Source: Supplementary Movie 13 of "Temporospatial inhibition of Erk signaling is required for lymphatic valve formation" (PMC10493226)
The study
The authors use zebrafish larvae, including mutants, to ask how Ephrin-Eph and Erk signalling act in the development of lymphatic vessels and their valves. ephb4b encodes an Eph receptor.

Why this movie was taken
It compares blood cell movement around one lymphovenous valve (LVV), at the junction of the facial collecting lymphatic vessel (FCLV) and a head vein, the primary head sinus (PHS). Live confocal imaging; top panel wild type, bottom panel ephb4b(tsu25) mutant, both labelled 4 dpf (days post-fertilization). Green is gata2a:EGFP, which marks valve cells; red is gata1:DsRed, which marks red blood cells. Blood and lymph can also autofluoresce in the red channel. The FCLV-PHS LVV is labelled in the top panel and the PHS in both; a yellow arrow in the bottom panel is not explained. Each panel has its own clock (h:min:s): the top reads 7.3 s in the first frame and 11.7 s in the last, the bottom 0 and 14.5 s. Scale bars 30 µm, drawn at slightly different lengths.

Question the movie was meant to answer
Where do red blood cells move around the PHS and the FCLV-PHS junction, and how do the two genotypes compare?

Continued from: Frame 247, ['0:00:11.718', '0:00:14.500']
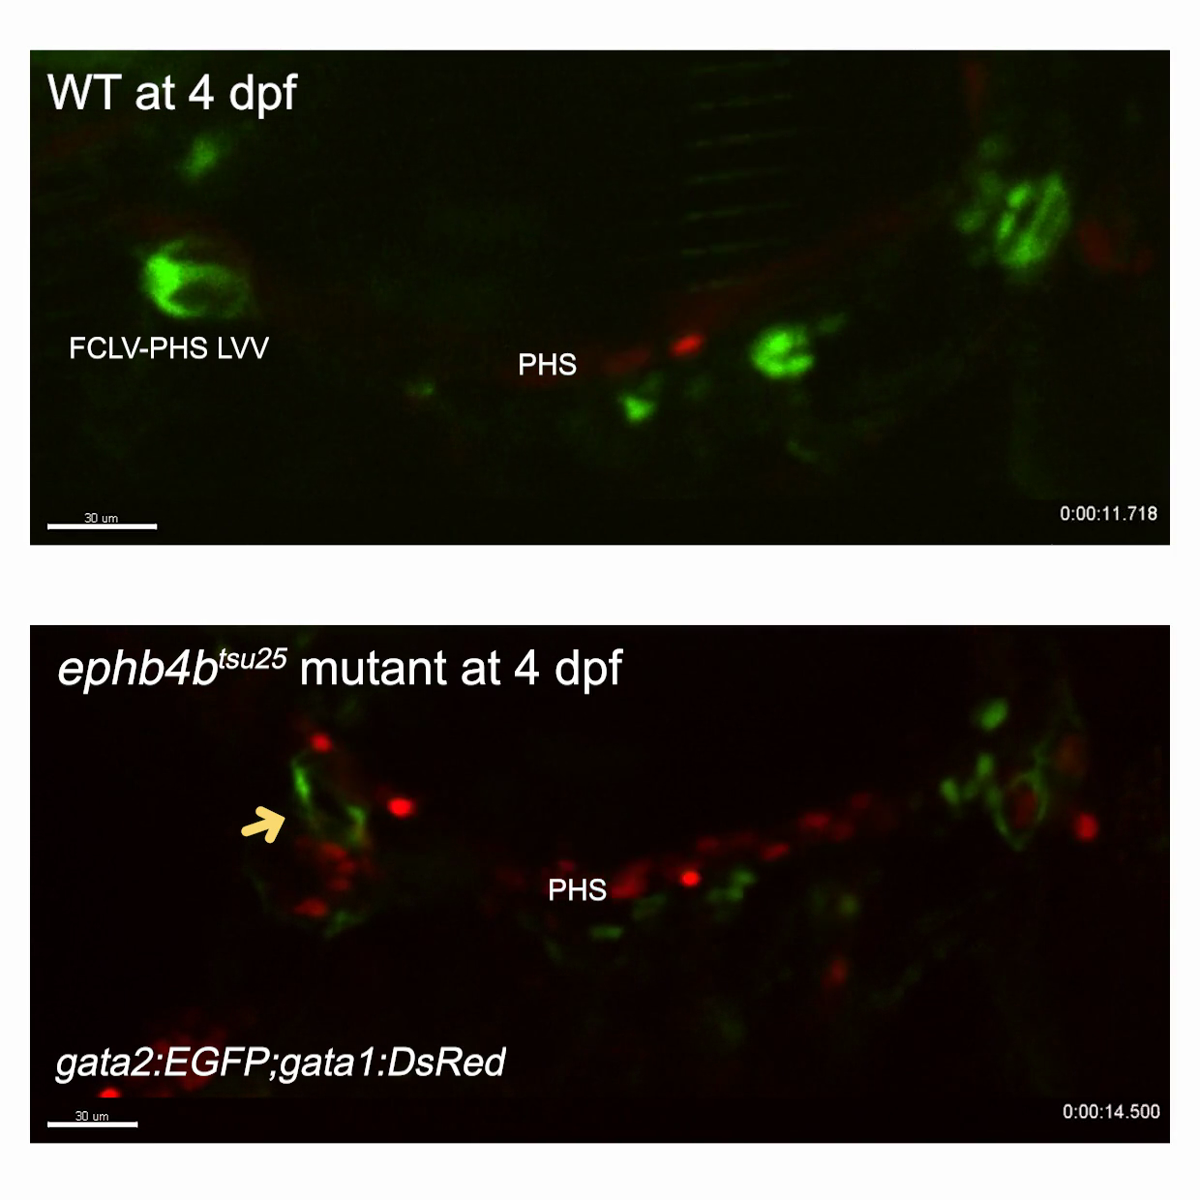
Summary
The lymphovenous valve should let lymph leave the facial lymphatic (FCLV) for the PHS while excluding venous blood. In wild type, gata2a:EGFP valve cells form a thick cup, and gata1:DsRed red cells travel round its outer rim into the PHS. One pauses at the cup's mouth (8.40 s) and is swept away by 8.77 s; a second follows (8.91-9.20 s). DsRed also appears briefly in the hollow (9.34, 11.07 s, brightest at 11.43 s) and clears within one or two time points. PHS flow pulses about every 0.45-0.47 s in both larvae, as expected from the heartbeat.

In the ephb4b mutant, valve cells form two thin strips with a gap. Red cells collect in the pocket beyond, probably the FCLV, clearly from about 2.6 s. Probable inward passages come at 4.34-4.48, 5.57-5.64, 7.74-8.24 and 10.77-10.84 s, and another cell creeps into the gap between 11.27 and 12.92 s. Much of the exchange comes at isolated time points (such as 4.92, 8.17, 9.98 and 11.20 s) when the pocket's outline jerks 2-4 µm toward the valve. Between them the pocket's cells are often almost still through several heartbeats. After 11.3 s no jerk occurs, and several cells remain at 14.50 s. Leaky leaflets fit best; whole-field tissue or focus shifts explain other brief emptyings (3.33, 4.05, 5.50 s).

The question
The movie answers partly. In wild type, red cells pass the junction into the PHS, some may enter the cup's venous side, and none is seen beyond its closed end (8.40, 8.91, 11.36-11.72 s). In the mutant, red cells also occupy the pocket beyond the valve strips (3.55, 5.35, 6.36, 14.50 s), while others stream down the PHS. This supports venous reflux through a faulty valve. It does not prove it: some cells can be followed into the gap but none from the vein to the depth of the pocket, the pocket has no lymphatic marker, and another vessel could supply it. One larva per genotype is shown, with 4.4 s of wild type against 14.5 s of mutant.

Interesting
First, the mutant's red cells cross mainly in brief episodes, not with every heartbeat. The pocket may be squeezed from outside and refill through the faulty valve: lymph in the zebrafish face is known to depend on movement of nearby muscle and skeleton (PMC9299638), and at 3.5 dpf the normal valve also opens only at scattered moments (the study's Supplementary Movie 3). Confidence is moderate for the timing, low for the cause, since displacement out of plane looks similar. Fast volumetric imaging with a lymphatic marker, with and without muscle paralysis, would test it.

Second, at the opposite end of the PHS, a ring of EGFP cells encloses DsRed signal in the mutant (5.35, 6.36, 14.50 s), while in wild type red cells lie beside the comparable, thicker structure. Its position matches the second lymphovenous valve labelled in Supplementary Movie 3, where another facial lymphatic structure (RFLS) meets the common cardinal vein. That valve may be faulty too, or the focal planes may differ. Confidence is low; the same imaging would test it.

Third, the mutant's valve cells look thinner and separated. EphB4 signalling is needed for lymphatic valves in mice (PMC4403310), so it may build or hold leaflets together here, but plane and brightness could contribute. Confidence is moderate; count valve cells and reconstruct leaflets in siblings before and after 4 dpf, and restore ephb4b in endothelium.

